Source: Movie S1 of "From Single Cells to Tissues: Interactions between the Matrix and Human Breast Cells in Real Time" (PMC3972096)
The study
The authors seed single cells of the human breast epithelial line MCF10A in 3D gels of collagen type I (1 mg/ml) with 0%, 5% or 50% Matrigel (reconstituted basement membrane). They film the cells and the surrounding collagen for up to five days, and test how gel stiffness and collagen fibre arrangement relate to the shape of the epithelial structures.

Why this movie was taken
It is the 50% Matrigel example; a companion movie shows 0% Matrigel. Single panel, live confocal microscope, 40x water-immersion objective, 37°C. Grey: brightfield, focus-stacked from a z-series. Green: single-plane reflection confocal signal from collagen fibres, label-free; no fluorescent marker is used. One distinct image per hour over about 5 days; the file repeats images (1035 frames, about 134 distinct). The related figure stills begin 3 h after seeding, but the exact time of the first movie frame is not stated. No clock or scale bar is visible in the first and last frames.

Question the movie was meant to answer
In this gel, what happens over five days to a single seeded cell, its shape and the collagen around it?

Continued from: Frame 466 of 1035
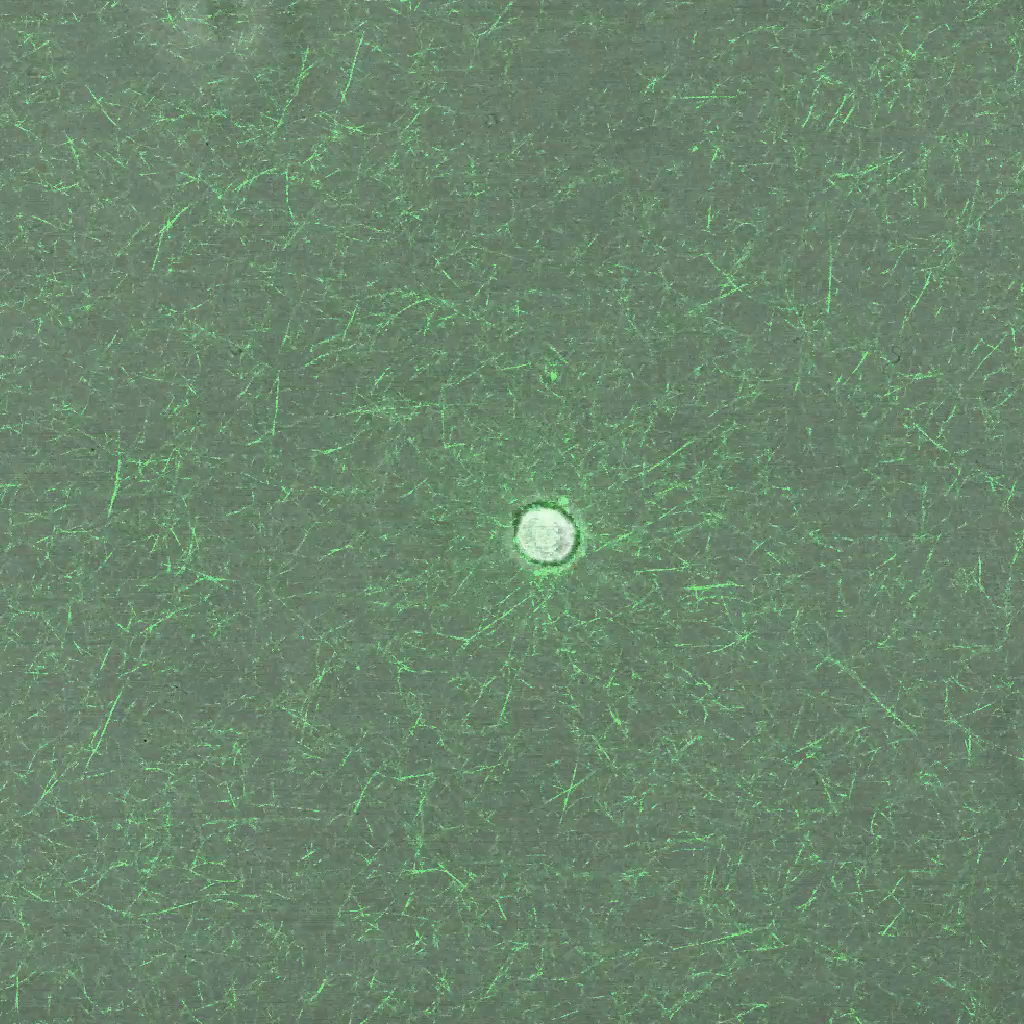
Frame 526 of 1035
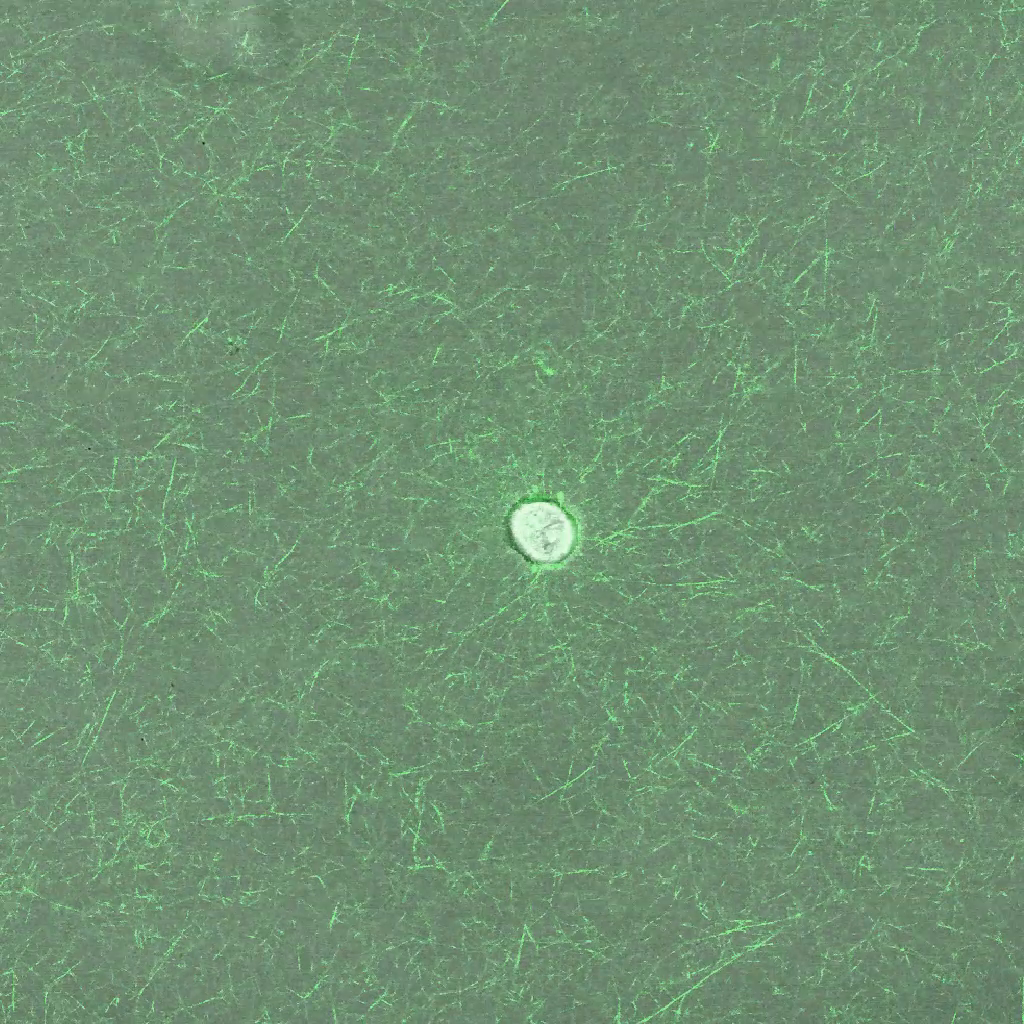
By image 35 (34–60 h) the structure's grip on the collagen shows most clearly at one flank, where several straight strands converge like branches onto a narrow region of the surface and reach more than two diameters out. Flank strands were partly visible at image 32 at another depth. The convergent pattern is shared by images 34 and 35, whose planes match closely, so it is stable over that one step. Integrin-linked actomyosin pull focused there could bundle fibres this way, but the strands show almost no inward movement, so their alignment may be older. A thinner strand still meets the lower face, so the fan's weakening since image 31 need not mean release.

The structure has been slightly oval since image 33, but without a protrusion or migration, and is a little larger than at image 31. An oblique dark line and patch now mark its interior. A boundary between compacted daughters could look like this, which keeps division possible, but no second outline or complete cleft is resolved, and organelles or focus-stacking could produce the same markings.

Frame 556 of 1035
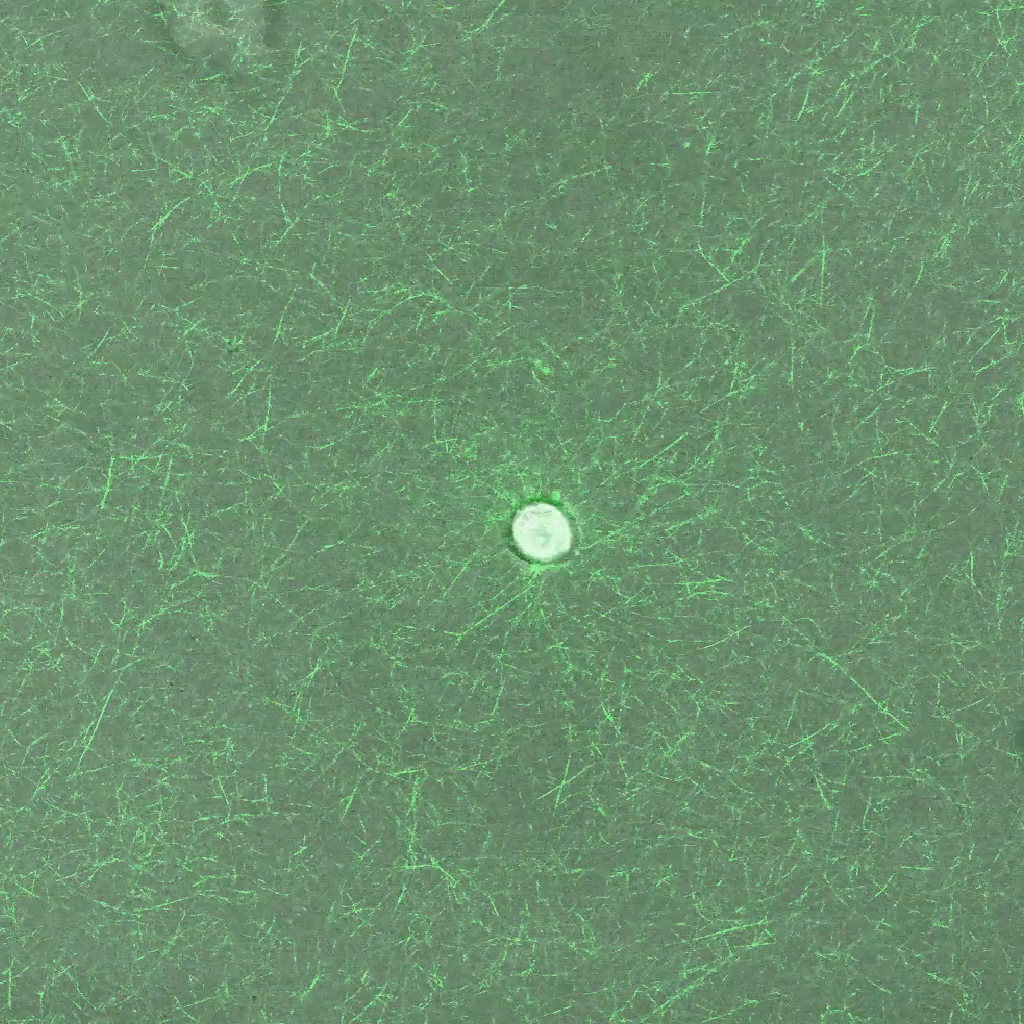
By image 38 (37–65 h) the structure is still anchored, and its lower collagen fan proves intact, which supports the earlier caution that the fan's fading at image 35 was not release. A long strand with a forked far end runs straight to a dense tuft on the lower face, with finer fibres converging beside it. The fan reappeared at image 36 as the wider mesh changed, so the plane shifted. It then persisted through images 36 to 38 among matching distant fibres, with no inward movement. Steady actomyosin tension or collagen left aligned by earlier pulling could both hold this pattern. The flank strands look weaker mainly because of the new depth.

The oblique line inside faded by the next image; a small dark central spot followed at image 37 and is now gone too. Such brief marks suit organelles or focus-stacking better than a lasting boundary between daughters, so division gains no support. The outline is rounder again, so the slight oval at image 35 was not the start of elongation.

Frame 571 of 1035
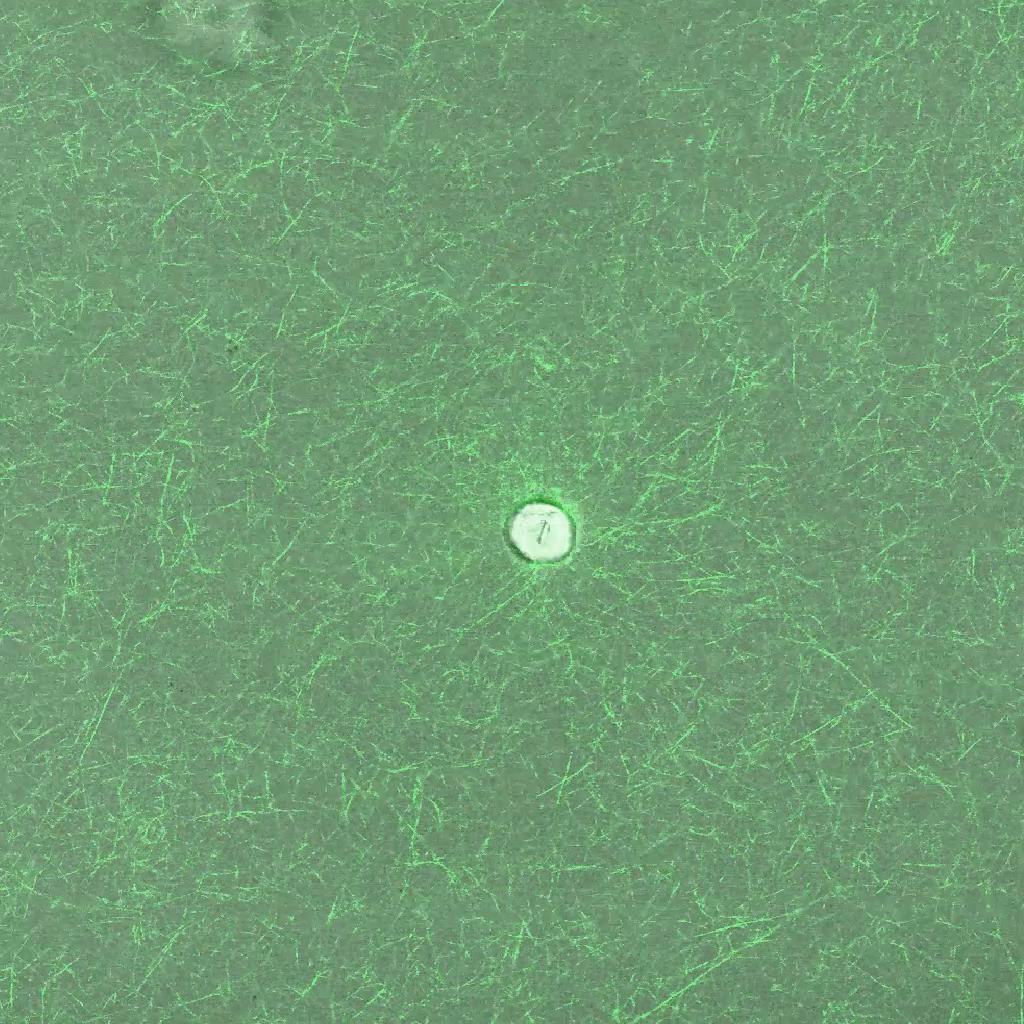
At image 39 (38–67 h) the structure still sits at the centre of an organised collagen network, and its flank attachment has reappeared. Several strands converge on that side and reach more than two diameters out, while the lower tuft and forked strand have faded without disappearing. The distant fibres now resemble those of images 34 and 35, when the flank strands were last clear, so the plane has probably returned to that depth. This explains the exchange better than release below and new pulling at the flank. Flank and lower fibres therefore probably belong to one three-dimensional network, held by actomyosin tension or left aligned by earlier pulling. The broader haze of collagen around the upper rim could be the same effect.

Inside, a short oblique dark bar has appeared near the centre. Its appearance slightly weakens the last note's case against a boundary between compacted daughters. A metaphase plate is another possibility, but the bar does not reach the edges, no furrow is visible, and organelles or focus-stacking could also produce it. The outline stays round, without migration or protrusion.

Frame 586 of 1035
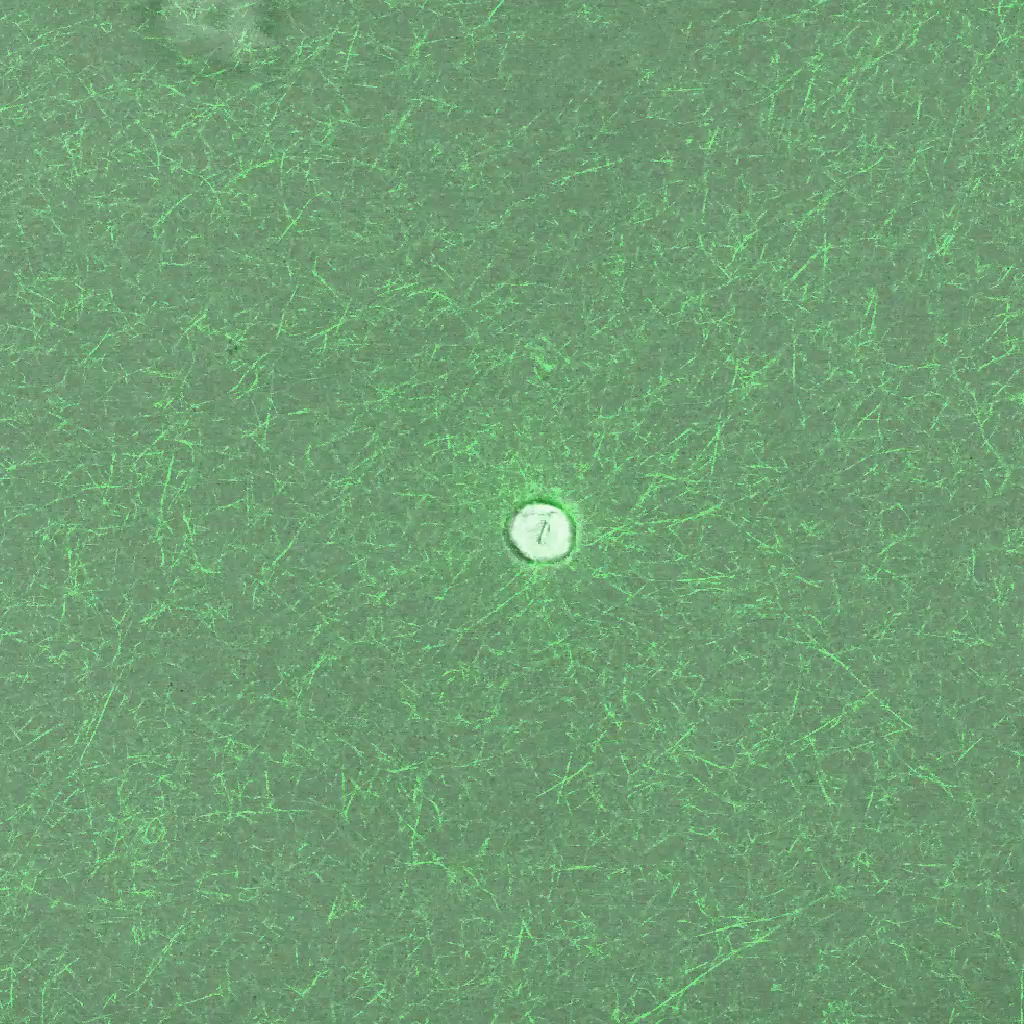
The system shows no change here, because this is the same image repeated. The collagen strands, the outline and the oblique bar all match the previous view in fine detail, with no displacement of the field. The flank strands still converge on the same side of the surface and the thinner strand still runs to the lower tuft, but their stillness says nothing about the balance between actomyosin tension and the gel's resistance.

For the same reason, the oblique bar has been seen at only one time point. It cannot be called lasting, so a metaphase plate, a boundary between daughters, an organelle or a focus-stacking line all remain possible. Nor can its fixed angle be used to argue for or against rotation of the structure.

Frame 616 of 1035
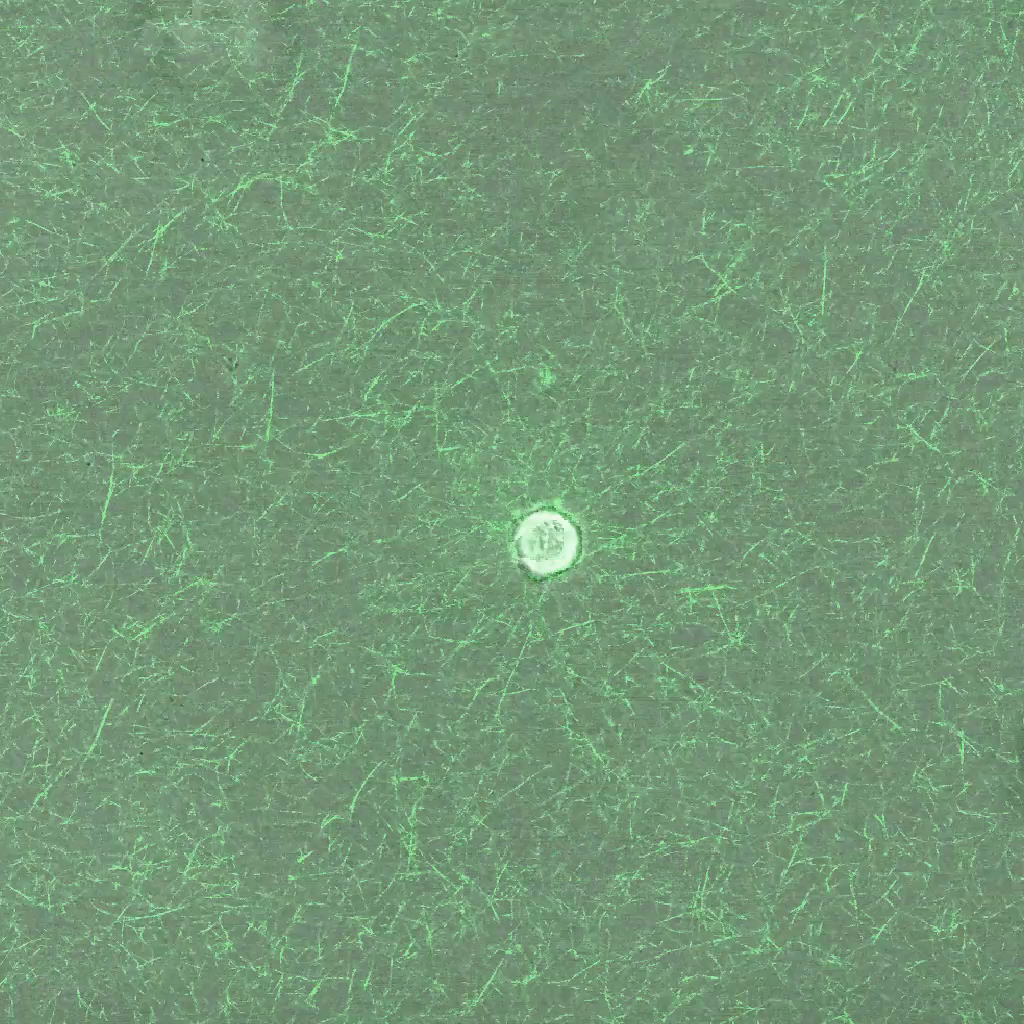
By image 42 (41–72 h) the structure is still round, compact and anchored, and its lower collagen fan is clearly part of a lasting network. Long, straight strands again run to its lower face. They were visible at image 40, largely absent at image 41, and are now back along with the same distant fibres, so the imaging depth changed and the cell did not release and grip again. Between images 40 and 42 the matching strands show no clear inward movement, which fits steady actomyosin tension or alignment left by earlier pulling. The structure's one-step displacement at image 40 is shared by the surrounding field, so it is not migration.

The oblique bar vanished by the next image, with no furrow or separate daughters, and granular markings now fill the centre. A lasting daughter boundary is therefore less likely, while a brief mitotic plate cannot be excluded at this image spacing. Organelles or focus-stacking could explain both patterns. Small reflective knobs on the upper rim, present in several images, are probably gathered collagen, although tiny surface blebs cannot be excluded.

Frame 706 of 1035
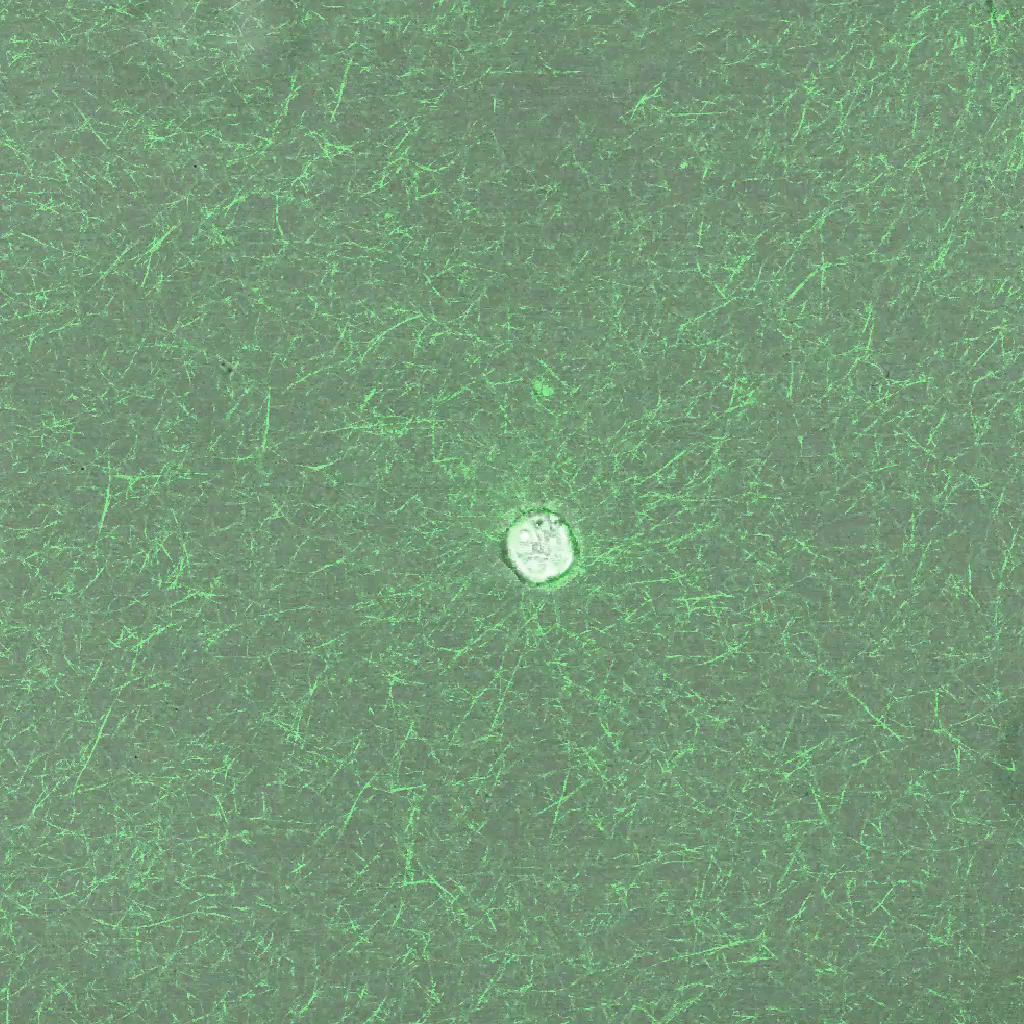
By image 47 (46–81 h) the structure is still compact and anchored, and its slow widening continues. Its outline turned angular at image 45 and oval at image 46, then became rounder; averaged over neighbouring images it is about 5% wider than around image 40. Steady enlargement since the start makes division into several cells increasingly likely. Several rounded pale patches, separated by darker lines and spots, now replace the diffuse central granules, with a fainter version one image earlier. A few E-cadherin-linked daughters packed together would fit this better than the earlier single bars did. Vacuoles in one enlarged cell, or focus-stacking, could also explain it, and no furrow or complete cell boundary is resolved.

A forked collagen bundle on one flank persisted through images 43 to 46 without inward movement, then became less distinct, though strands still point to that side. Many distant fibres match, so the depth is similar, but a slight focal shift could blur the bundle and release cannot be claimed. The collar curves beneath that flank, consistent with collagen held by integrin-linked tension or pressed by a growing structure. The knobs seen on the rim at image 42 have gone.

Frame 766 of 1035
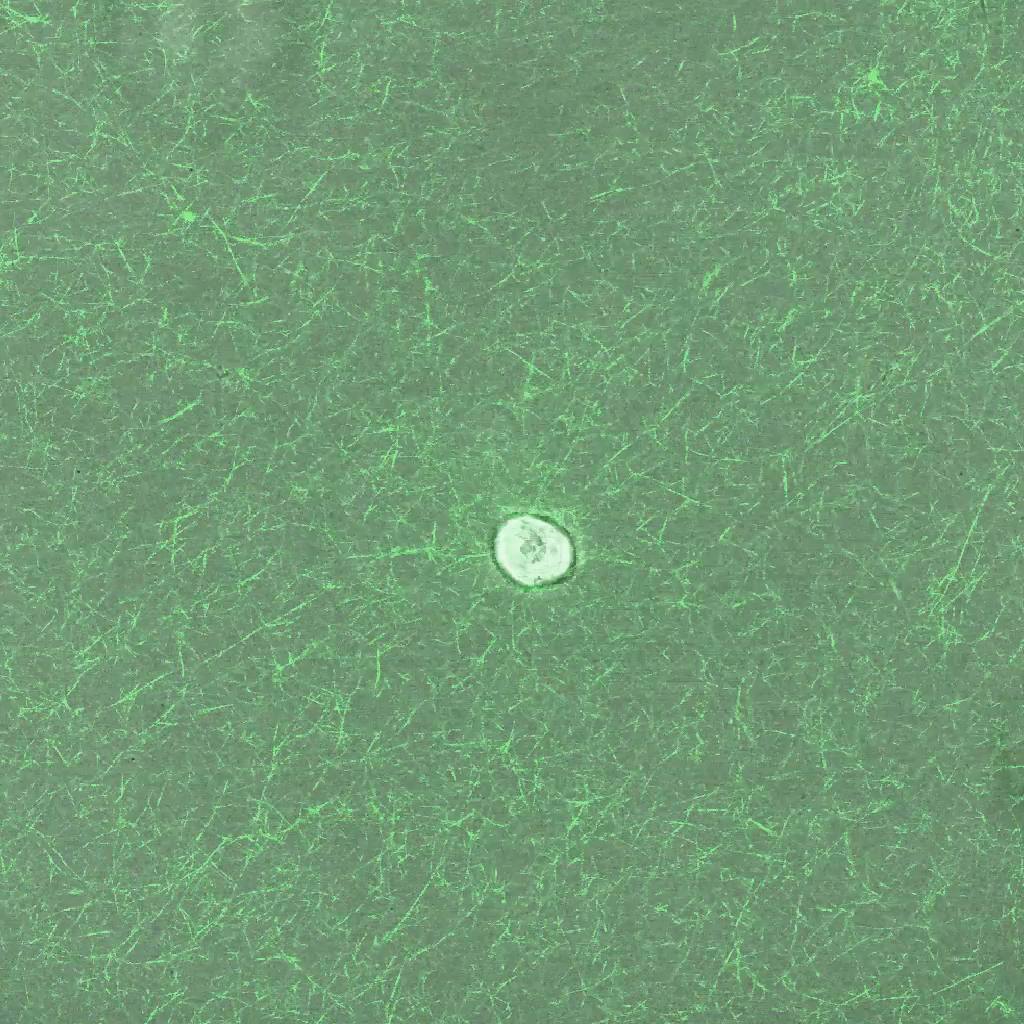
By image 51 (50–88 h) the structure has grown along one axis while staying compact and anchored. It has kept a smooth oval outline for three images, about as long as the earlier oval at images 33 to 36, and is roughly a seventh longer than at image 47 but hardly wider across. Collagen strands meet it near both ends of the long axis, so tension along them could favour this shape, as could daughters packed side by side. No protrusion or clear migration accompanies it.

The flank bundle opposite the one described at image 47 was long and straight at images 49 and 50, and now appears as a shorter, thicker strand. The distant mesh drifts steadily out of match over these images, so the plane is moving to another depth. This explains these changes, and the lower fan's fading, better than pulling or release.

The pale patches at image 47 vanished by the next image, weakening that part of the multicellular reading, although the growth behind it continues. A lobed dark cluster now marks the centre, but no cell boundaries or cleared lumen can be identified.

